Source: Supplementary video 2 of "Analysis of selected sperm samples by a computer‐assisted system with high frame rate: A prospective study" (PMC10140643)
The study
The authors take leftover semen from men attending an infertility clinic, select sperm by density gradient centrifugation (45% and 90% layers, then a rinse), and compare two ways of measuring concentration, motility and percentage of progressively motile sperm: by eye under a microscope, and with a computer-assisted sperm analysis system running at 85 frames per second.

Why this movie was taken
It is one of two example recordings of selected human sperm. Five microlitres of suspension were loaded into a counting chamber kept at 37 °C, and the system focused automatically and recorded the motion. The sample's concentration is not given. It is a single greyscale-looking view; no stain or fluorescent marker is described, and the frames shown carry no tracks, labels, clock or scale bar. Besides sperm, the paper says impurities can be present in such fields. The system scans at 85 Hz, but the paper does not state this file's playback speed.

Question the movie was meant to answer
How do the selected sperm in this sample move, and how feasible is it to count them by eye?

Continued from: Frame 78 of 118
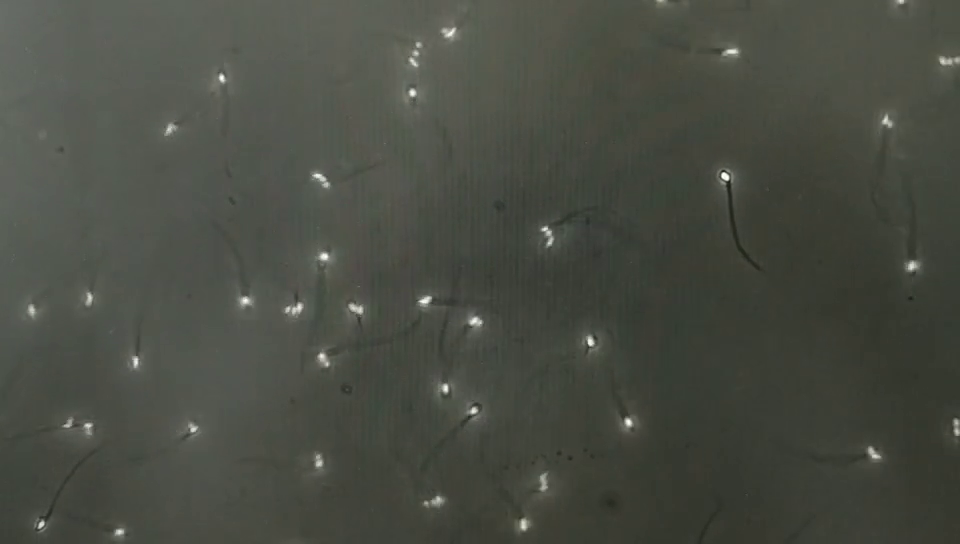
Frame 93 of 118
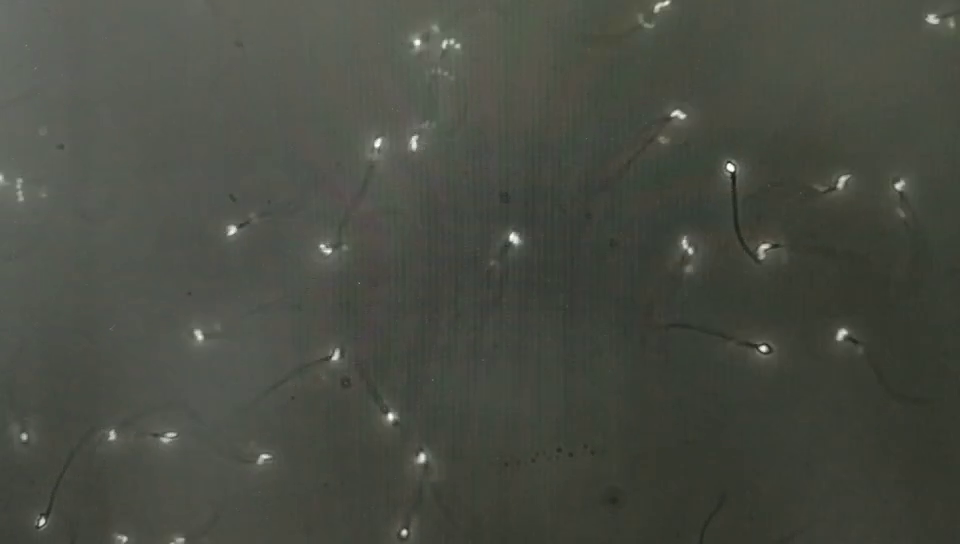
The motile sperm keep crossing the immotile ones without sticking, in a repeat of frames 12 to 27, so these are the same encounters as before and not additional ones. One swimmer arrives from the lower left, passes over the middle of the sharp-tailed sperm's flagellum and continues up and right. Another, coming from the right, has just reached that tail's tip. The immotile cell straightens up and leans back by several degrees, exactly as in the first pass, so this rocking is real movement of the cell. Its smoothness and lack of a bending wave favour passive rocking by neighbours, who probably swim at slightly different depths.

Right of centre, two swimmers converge almost head to head, then part, one upward and one rightward. The leftward swimmer covers roughly two tail lengths on a nearly straight course while its tail alternates between arched and straight, so repeated side-to-side beating averages into forward thrust. The weak swimmer creeps upward and leaves the field, confirming slow progression.

The fixed lower-edge flagellum persists, strengthening the case for a third immotile cell. The visible count falls to about thirty while the immotile cells remain, so percentage motility in one field would also fluctuate.

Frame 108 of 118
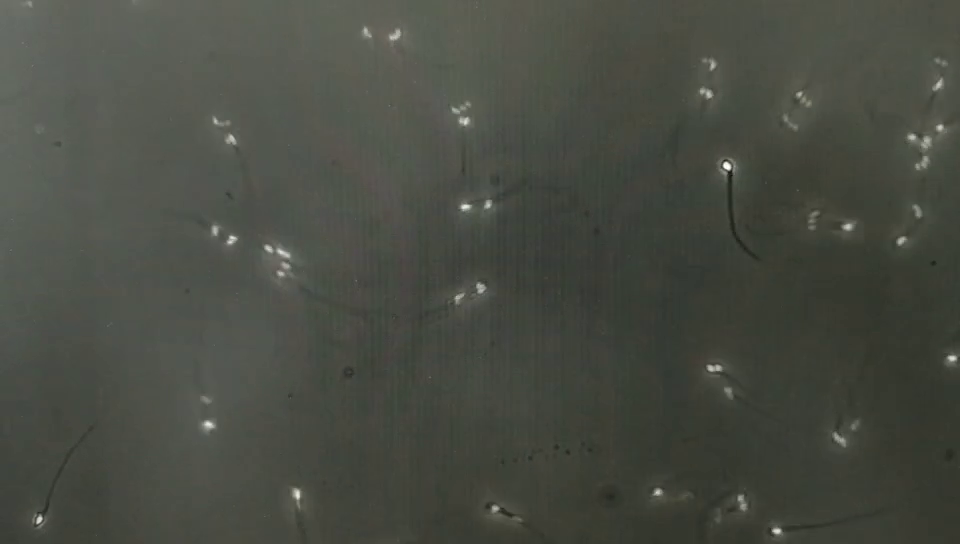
The motile sperm keep passing the immotile one without sticking, in a repeat of frames 27 to 41. The swimmer at the tail tip crosses the sharp-tailed sperm's flagellum and pulls clear to the left, and another runs upward close beside its head and continues beyond it. As the first swimmer drags its tail away, the outer part of the immotile flagellum again swings aside by about ten degrees, so the contact does move it, though no beat follows.

Several swimmers gather around the lower-left immotile sperm. Then one frame overlays two arrangements and nearly all motile cells change position at once: the clip has again reached its end and jumped back to its start. What became of that group was never recorded, and its absence afterwards does not show that it dispersed. In the restarted part, sperm with crossed tails left of centre draw apart on diverging courses.

Swimmers crowd the fixed lower-edge flagellum without displacing it, which keeps a third immotile cell likely. Most motile heads are doubled but the immotile heads stay single: under thirty sperm give nearly fifty images, so a count by eye would again overstate motility.

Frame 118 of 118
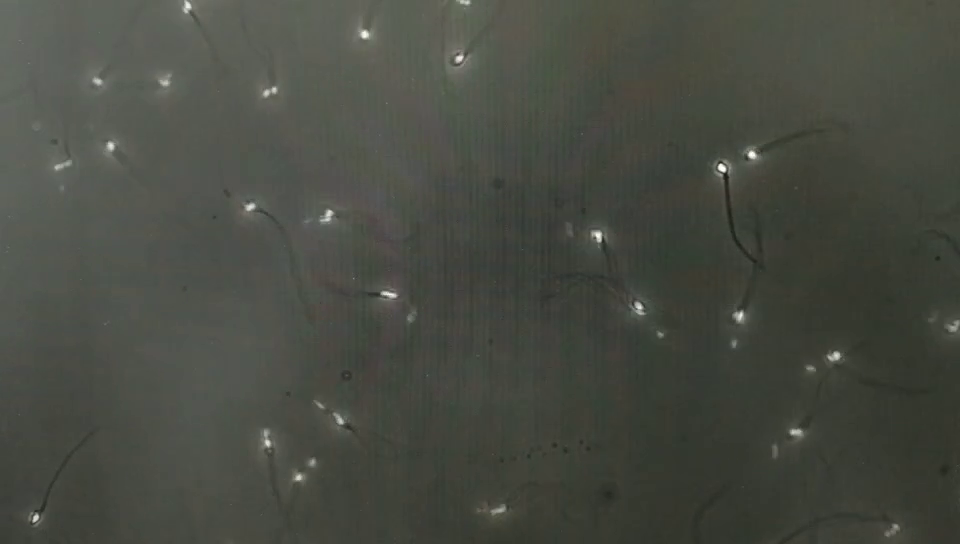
The motile sperm keep swimming through one another's paths without sticking, and the movie ends on a second showing of frames 41 to 52. Near the centre, a rightward and a leftward swimmer meet nearly head-on, overlap and pass, the first veering down and right and the second up and left, with flagella still crossed behind them. This is the encounter already described before frame 53, so it gives no independent evidence that contact deflects sperm. Two cells at upper left also pass in opposite directions.

Another swimmer descends over the sharp-tailed sperm's tail tip and pulls its head clear, and the immotile cell leans by a few degrees as it did the first time. A further swimmer reaches that immotile head as the movie ends; the first pass showed it leaving to the left unhindered.

The right-edge group disperses, and the visible count falls to the mid-twenties. That is the same low count seen near frame 53, not a decline over the recording. Counting by eye is feasible on a still view with few ghosts, like this one, but live counting must contend with crossings, exits and shifting local density.

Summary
These selected human sperm swim by flagellar bending, known to be driven by ATP-fuelled axonemal dyneins. Flagella bow to alternate sides while heads advance, often with lobed images that suggest yaw or rolling (frames 5–16). Most cells progress independently, and those that cross usually separate without visible attachment. One cell beats but gains little ground, and a sharp-tailed and a lower-left sperm never show a beat.

The footage is one clip shown on a loop of about 66 frames, probably filmed from a screen. The clip starts at about frame 38 and ends at about frame 103; frames 37 and 104 each overlay its end and its start. Frames 1–36 repeat as 67–103, and frames 38–52 repeat as 105–118. In real time, frames 38–66 therefore come before frame 1, and later crossings and counts are not new evidence. The visible count runs from about thirty, down to the mid-twenties (frame 53), up to the upper thirties (frames 67–81) and back to about thirty. The slow shift shared by particles and immotile cells is the view moving, which also hid the upper-edge sperm.

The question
The movie answers partly. Most sperm move progressively, on straight or gently curved paths in varied directions (frames 1–16). In frame 1 about 37 heads are visible and three look immotile: the sharp-tailed, lower-left and upper-edge cells. Roughly nine in ten therefore move in that one field, including weak swimmers. A fixed flagellum at the lower edge is probably a fourth immotile cell, its head out of view.

Speeds cannot be given without a scale or playback rate. Typical swimmers move about a fifth of a visible tail length between distinct images. Other work finds a beat near 20 Hz in tethered human sperm (PMC5680276), so each step probably skips several beats at ordinary swimming speeds, and successive tail shapes do not follow one beat.

Counting by eye is feasible on a clear still, such as frame 1. Live counting is harder: cells cross, exit and regroup (frames 16, 53), while blending duplicates moving heads but not immotile ones (frames 59, 76, 108). No manual count was compared here.

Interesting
1. The sharp-tailed sperm does not beat, but it is not rigidly still. It rocks by up to about ten degrees, and its outer tail swings by roughly ten degrees as a swimmer drags past (frames 32–36). Both recur when the clip repeats, so they are real movements. Passive rocking is most likely, because no bending wave appears; a feeble active bend is not excluded. In sea urchin sperm, inhibited tails and ATP-depleted axonemes can also be bent passively by fluid forces (PMC6249098). The cell might be dead, ATP-depleted, or alive with an axonemal defect. Viability staining or hypo-osmotic swelling, then demembranation with added ATP, would separate these.

2. One weak swimmer beats and changes tail shape, but gains little more than a third of the usual ground (frames 44–74). It is the same cell as the slow upper-left sperm of frames 1–25. Low-thrust waveforms, poor energy supply or surface drag could explain it. Poor progression is fairly certain; the cause is not. High-speed waveform tracing, with ATP or mitochondrial measurements, would test it.

3. Two sperm meet nearly head-on at the centre and leave on altered courses (frames 48–53; frame 118 shows the same event again). Contact or hydrodynamic coupling could steer them, but one encounter makes this weak, and another pair passed with courses kept (frames 54–60). Three-dimensional tracking could compare turning after close encounters, wide misses and no encounter.

